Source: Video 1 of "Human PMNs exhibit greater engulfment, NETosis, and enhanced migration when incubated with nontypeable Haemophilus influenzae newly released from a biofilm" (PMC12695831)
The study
The authors put human neutrophils (PMNs) from healthy donors' blood together with nontypeable Haemophilus influenzae (NTHI) from three sources (grown planktonically, from fluid above a biofilm, or released from a biofilm by an antibody) and compare what the PMNs do.

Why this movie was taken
It is one of three matching movies for this strain. Bacteria were left to settle on glass for 30 min, then PMNs were added and imaging began at once. Bacteria express GFP (green) and carry pHrodo Red, a pH-sensitive dye meant to fluoresce in acidic places such as a phagolysosome; overlap looks yellow. PMNs carry no stated label and are seen in the grey image. Single panel, 100x; the paper states one image every 30 s for 10 min, but this file has 15 frames and no clock or scale bar in the frames shown.

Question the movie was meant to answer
How do the PMNs behave with these bacteria over time, in red signal, cell appearance and number in view?

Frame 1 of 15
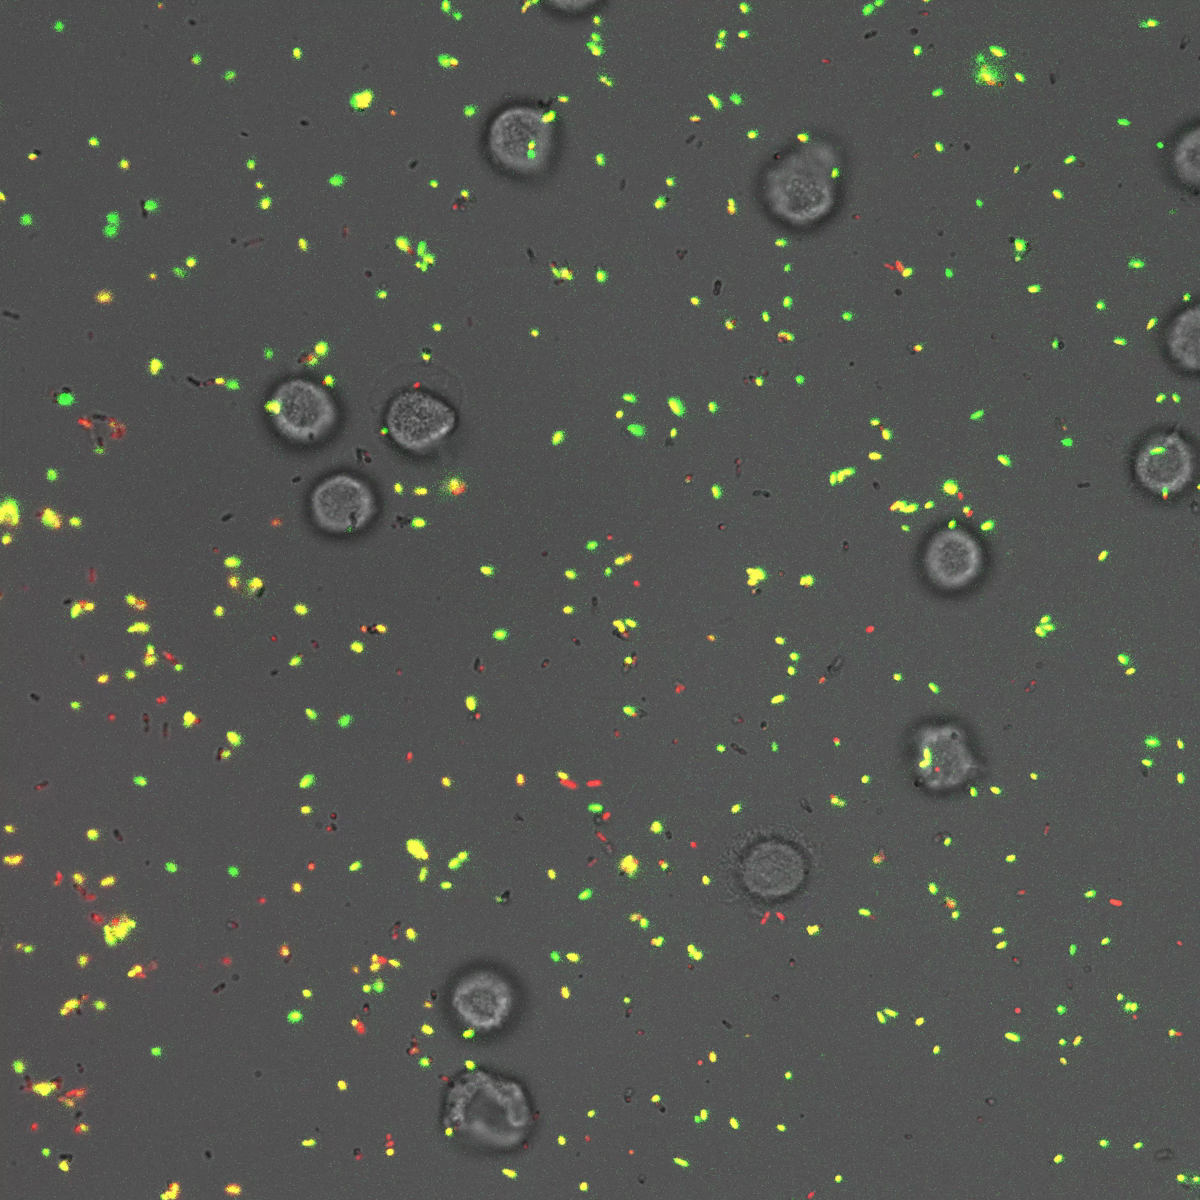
The neutrophils have only just settled among bacteria already on the glass, and most have not begun to crawl. About a dozen are in view, mostly rounded and granular with smooth edges, as expected of cells that have yet to spread and polarise. Neutrophils normally grip bacteria through complement, antibody and other receptors, extend actin-driven pseudopods around them, then fuse granules with the phagosome to kill the contents with proteases and oxidants.

The experiment probes how far that sequence proceeds with NTHI. GFP marks the bacteria, and pHrodo should brighten as their surroundings acidify. However, many bacteria lying free of any neutrophil already carry both signals, so pHrodo here has a substantial extracellular baseline. Only brightening within a neutrophil will suggest acidification. Some bacteria show pHrodo without visible GFP and others neither, perhaps through lost viability or uneven expression and labelling.

A few neutrophils already have bacteria at their margins or over their bodies. One irregular, ruffled cell overlaps several, including a small pHrodo spot, making it the best candidate for early uptake, although a single plane cannot separate engulfed from attached. Neutrophil condition also varies: one flatter cell has a fine granular fringe and another a faint circular halo, possibly a membrane bleb, hinting at early damage.

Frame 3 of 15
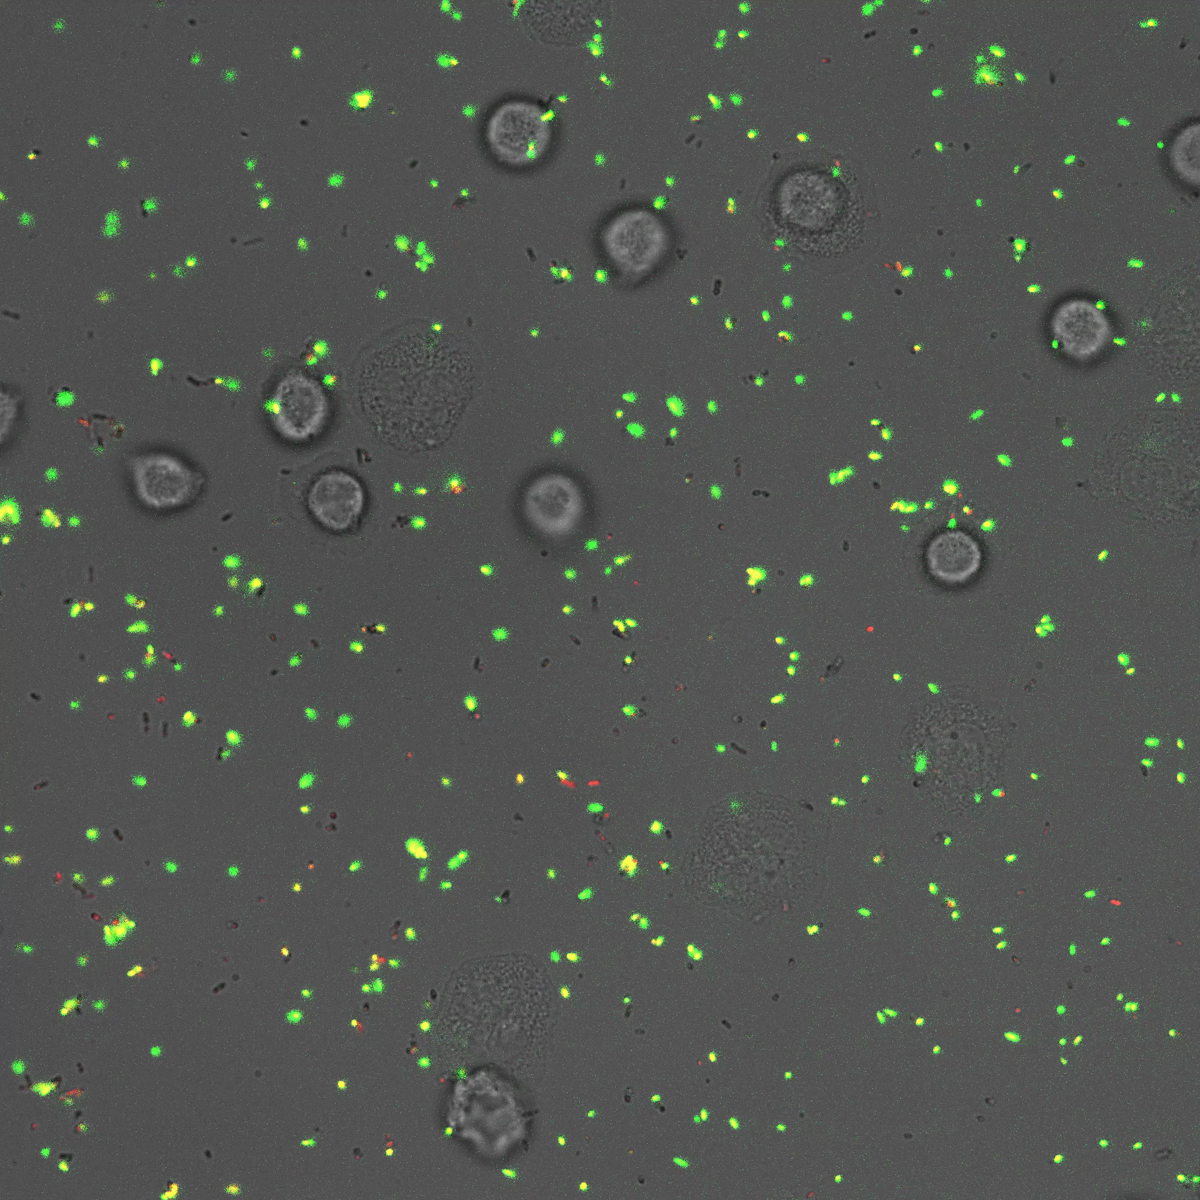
Many neutrophils are abruptly flattening on the bacteria-covered glass. At least six rounded cells become broad, faint, granular discs over these two frame steps. Several pass through a stage with a compact body inside a thin fringe, as the upper right cell does now, so the fringe and halo I read as possible damage were more likely early spreading. In neutrophils, such spreading follows integrin or Fc-receptor engagement, with actin pushing out membrane held in surface folds. Swelling and lysis can also leave pale, granular ghosts, and no marker here tests membrane integrity.

Other neutrophils remain round, and new round cells appear, probably settling from suspension, so the population is not in step.

The candidate for uptake flattened in the second step. Its pHrodo spot shrank to a trace, and the bacteria at its margin lost nearly all their pHrodo while their GFP kept its strength but blurred. Acidification is therefore not supported there; a rise in pH around engulfed bacteria would fit, but so would a shift out of the pHrodo focal plane. pHrodo also roughly halved on bacteria far from neutrophils, mostly in the first step, suggesting bleaching or a changing extracellular baseline rather than a phagosomal response.

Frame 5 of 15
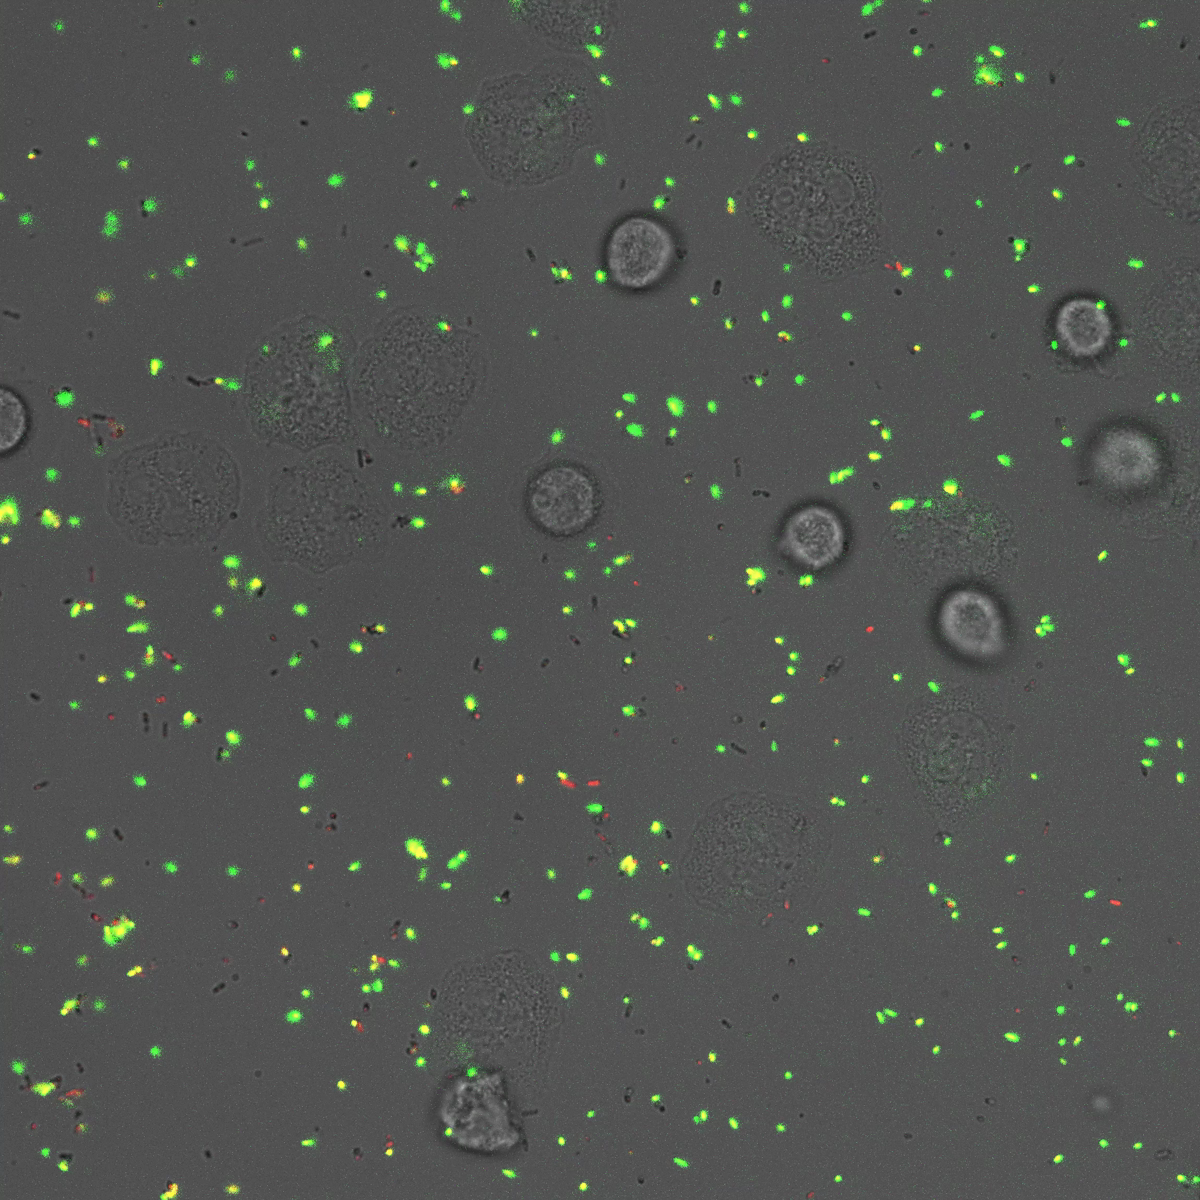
Neutrophils in contact with the glass keep flattening, and bacteria touching them are now losing their compact GFP signal. About seven more cells become broad granular discs, most within one or two frame steps, while three round cells arrive, probably from suspension. The discs stay put rather than crawl. One shows several rounded internal outlines, possibly nuclear lobes or vacuoles, so swelling and lysis remain as plausible as active spreading.

Two discs at right show the bacterial change best: bright GFP spots in one, and several along the upper margin of the other, blur into a weak haze and mostly vanish. Free bacteria nearby keep their GFP, which argues against general bleaching. Granule proteins may be permeabilising the bacteria, or oxidants destroying GFP, although bacteria shifting out of focus would look similar.

No sustained pHrodo rise accompanies this loss. In other studies, NADPH oxidase activity can keep young neutrophil phagosomes near neutral or alkaline, so missing pHrodo does not exclude uptake.

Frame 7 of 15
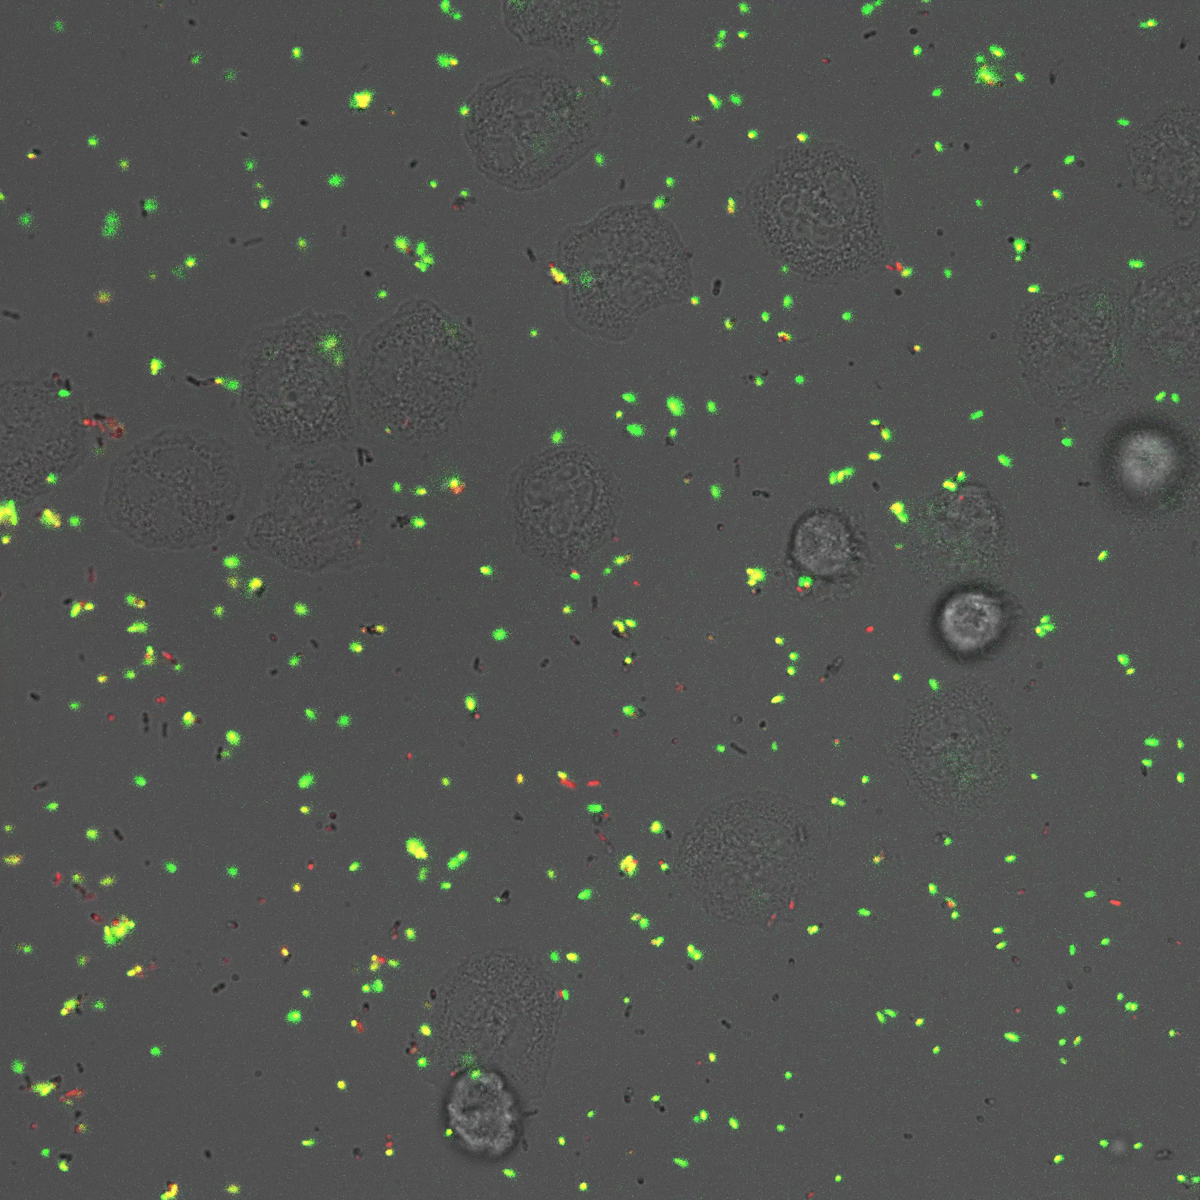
Neutrophils keep converting from round cells to flat discs, and no replacements settle, so the round pool halves from eight to four. Four flatten fully; another now has an uneven granular fringe. One new disc has a concave margin, and the disc between two round cells narrows and becomes more textured. Such uneven reshaping suggests adhesion and cytoskeletal tension, favouring living, spread cells over simple lysed ghosts, though membrane integrity remains untested.

Bacterial GFP again disappears where neutrophils make contact. Three bright bacteria touching one round cell at right are lost as it flattens, leaving only faint haze, while free bacteria nearby persist. That timing strengthens the case for local damage or GFP loss, though defocus beneath the disc remains possible.

Small pHrodo spots now stand out beside GFP-positive bacteria at several neutrophil margins, including the newly fringed cell. At that cell, and at the disc above the bottom neutrophil, the bacteria carry no more pHrodo than before, so the spots probably reveal label already present as the bacteria are moved. At left, pHrodo nearly doubles on a clump without visible GFP beside a newly spread cell, and a small pHrodo rod appears at another disc's edge. This could be early local acidification, but a change of focus would look similar.

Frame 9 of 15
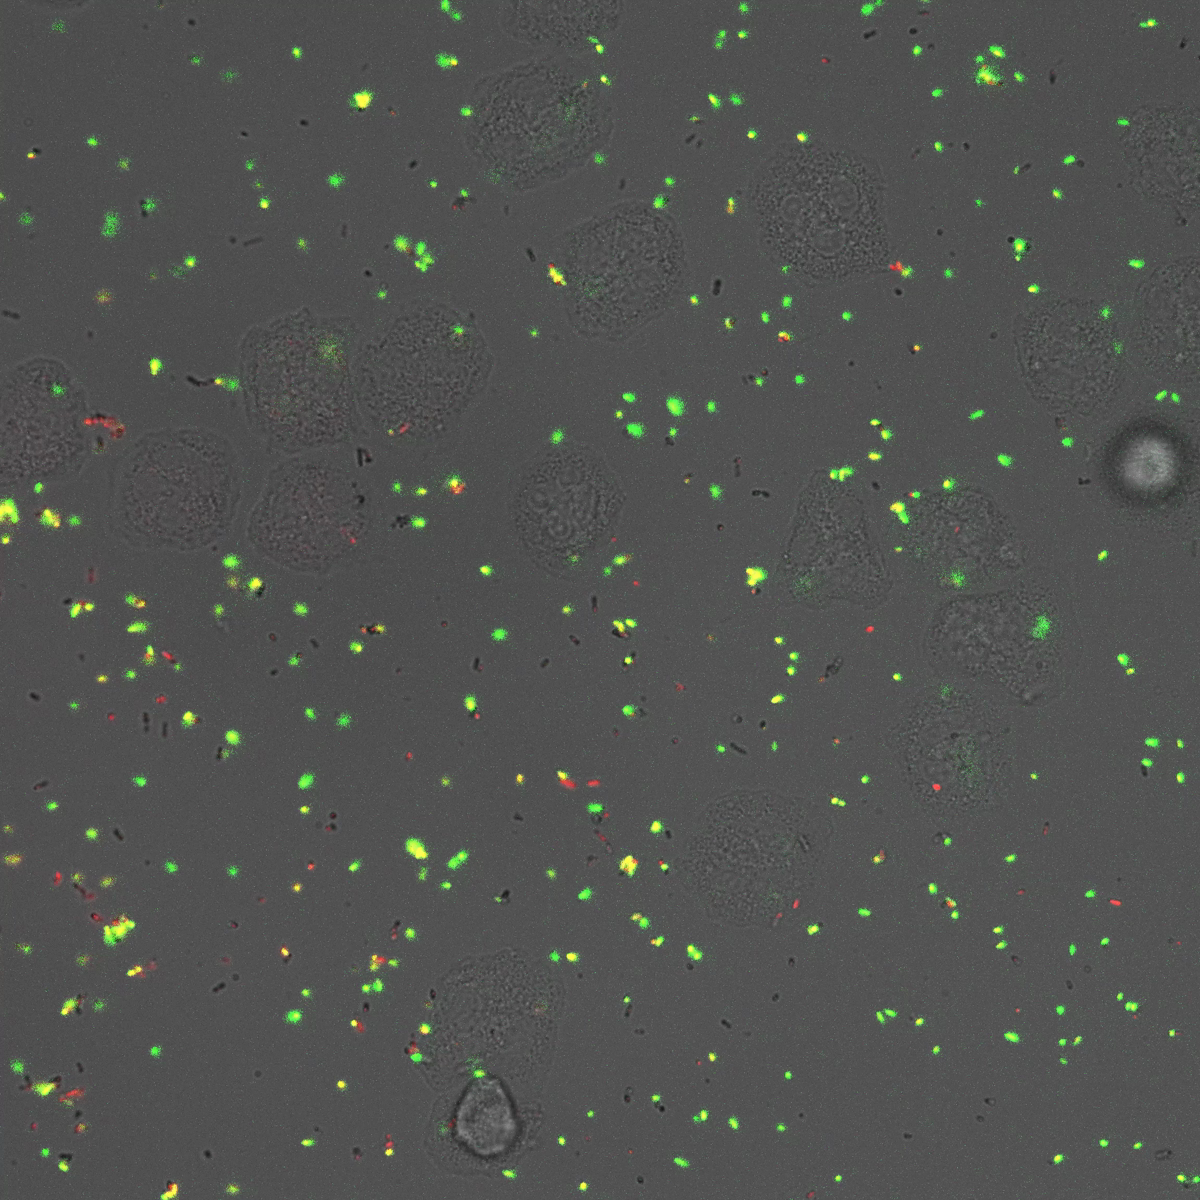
The last neutrophils in contact with the glass are finishing their spread, so the round pool falls from four to one blurred cell probably still above the focal plane. Two flatten completely, one passing briefly through a ruffled, lopsided stage, while the cell at the bottom is now a compact body within a thin fringe. One newly flat cell tapers to a tip touching a bacterial cluster, and the earlier concave disc has filled its notch. These reversible, directed shape changes support living cells with active actin and adhesion.

The five discs grouped at left now begin to gain faint, diffuse pHrodo across their bodies, starting together in the step before this frame although they flattened at different times. Free bacteria around them do not brighten. Acidic compartments receiving labelled material would fit; cell autofluorescence or free dye would too. Right-hand discs show no such rise, only a bright pHrodo spot inside one beside GFP haze, perhaps an acidifying phagosome or a bacterium bringing pre-existing signal into view.

Bacterial GFP blurs again beneath spreading cells, yet spots sharpen at the margin of the far-right disc, and a hazy patch brightens between two others. Some of the GFP loss may therefore be neutrophils moving bacteria out of focus.

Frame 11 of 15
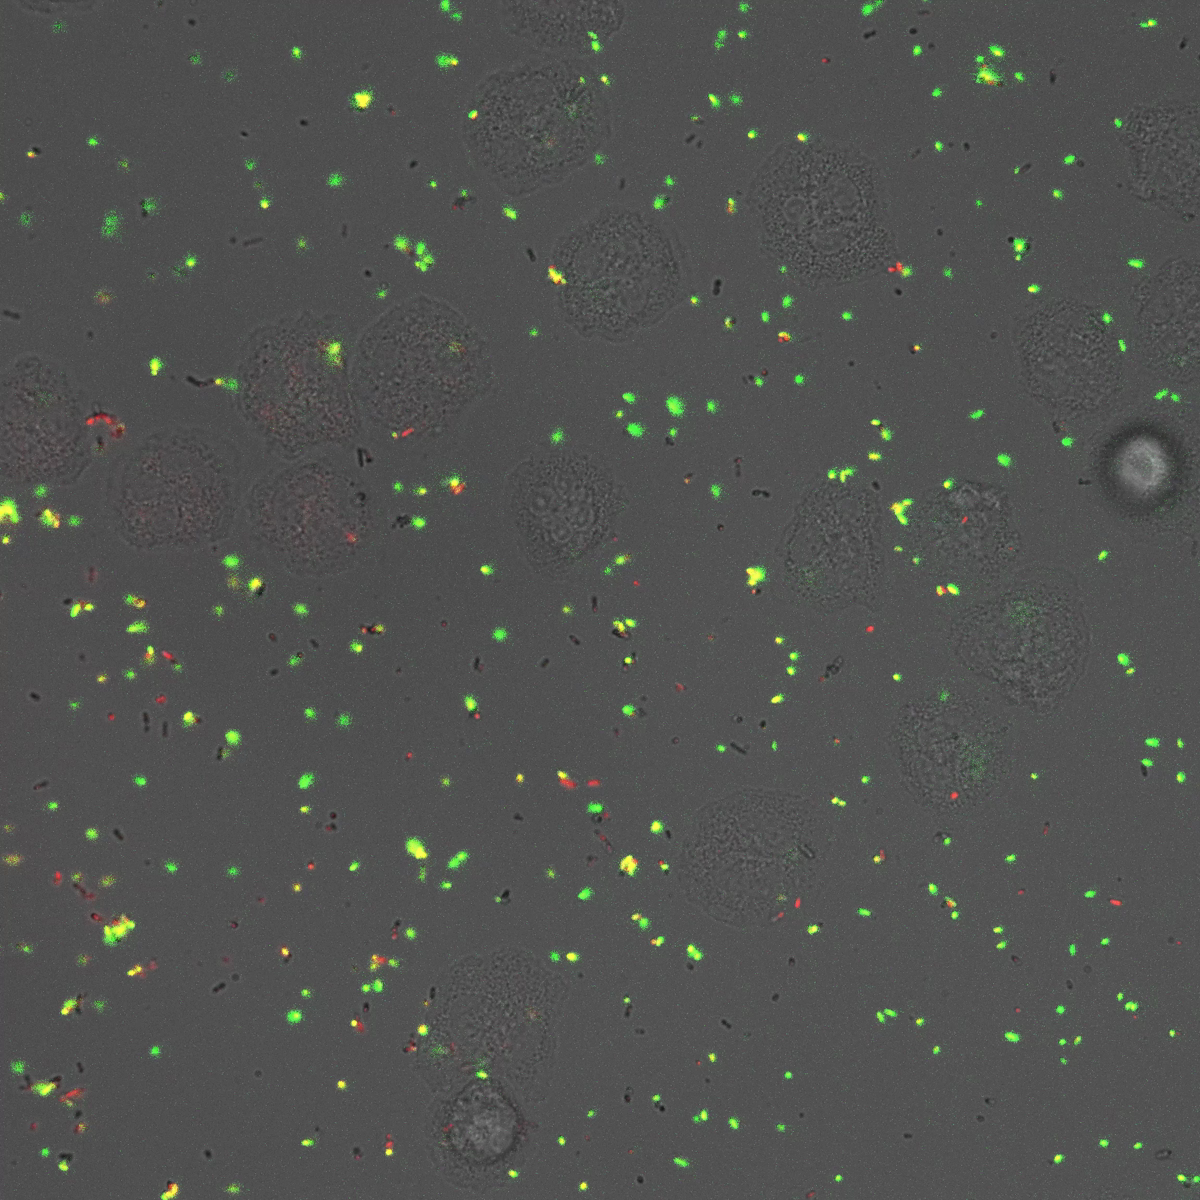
The neutrophils have largely stopped spreading and now reshape and shift slightly in place, moving bacteria as they do. The tapered cell draws in its tip and rounds out, and the disc to its right pulls its lower margin back. As it withdraws, the GFP haze there resolves into two sharp, bright bacteria, one with pHrodo, just outside the cell. Other hazes sharpen at the far-right disc and in the left-hand pair, so defocus explains part of the earlier GFP loss. Most bacteria lost from view beneath neutrophils do not reappear, however: GFP over the cells, about 40% down relative to free bacteria, recovers only slightly. Lasting displacement, uptake and damage all remain possible.

The diffuse pHrodo in all five left-hand discs roughly doubles over these two steps and now resolves into faint speckle, while free bacteria around them do not brighten. The disc above the bottom neutrophil begins to show it too. Acidic compartments would fit, although free dye and cell background remain alternatives. At right, the pHrodo spot inside one disc drifts toward its margin without brightening, and a second strengthens in another disc above.

The bottom neutrophil's compact body is broadening, while the blurred cell stays round. None arrive or leave.

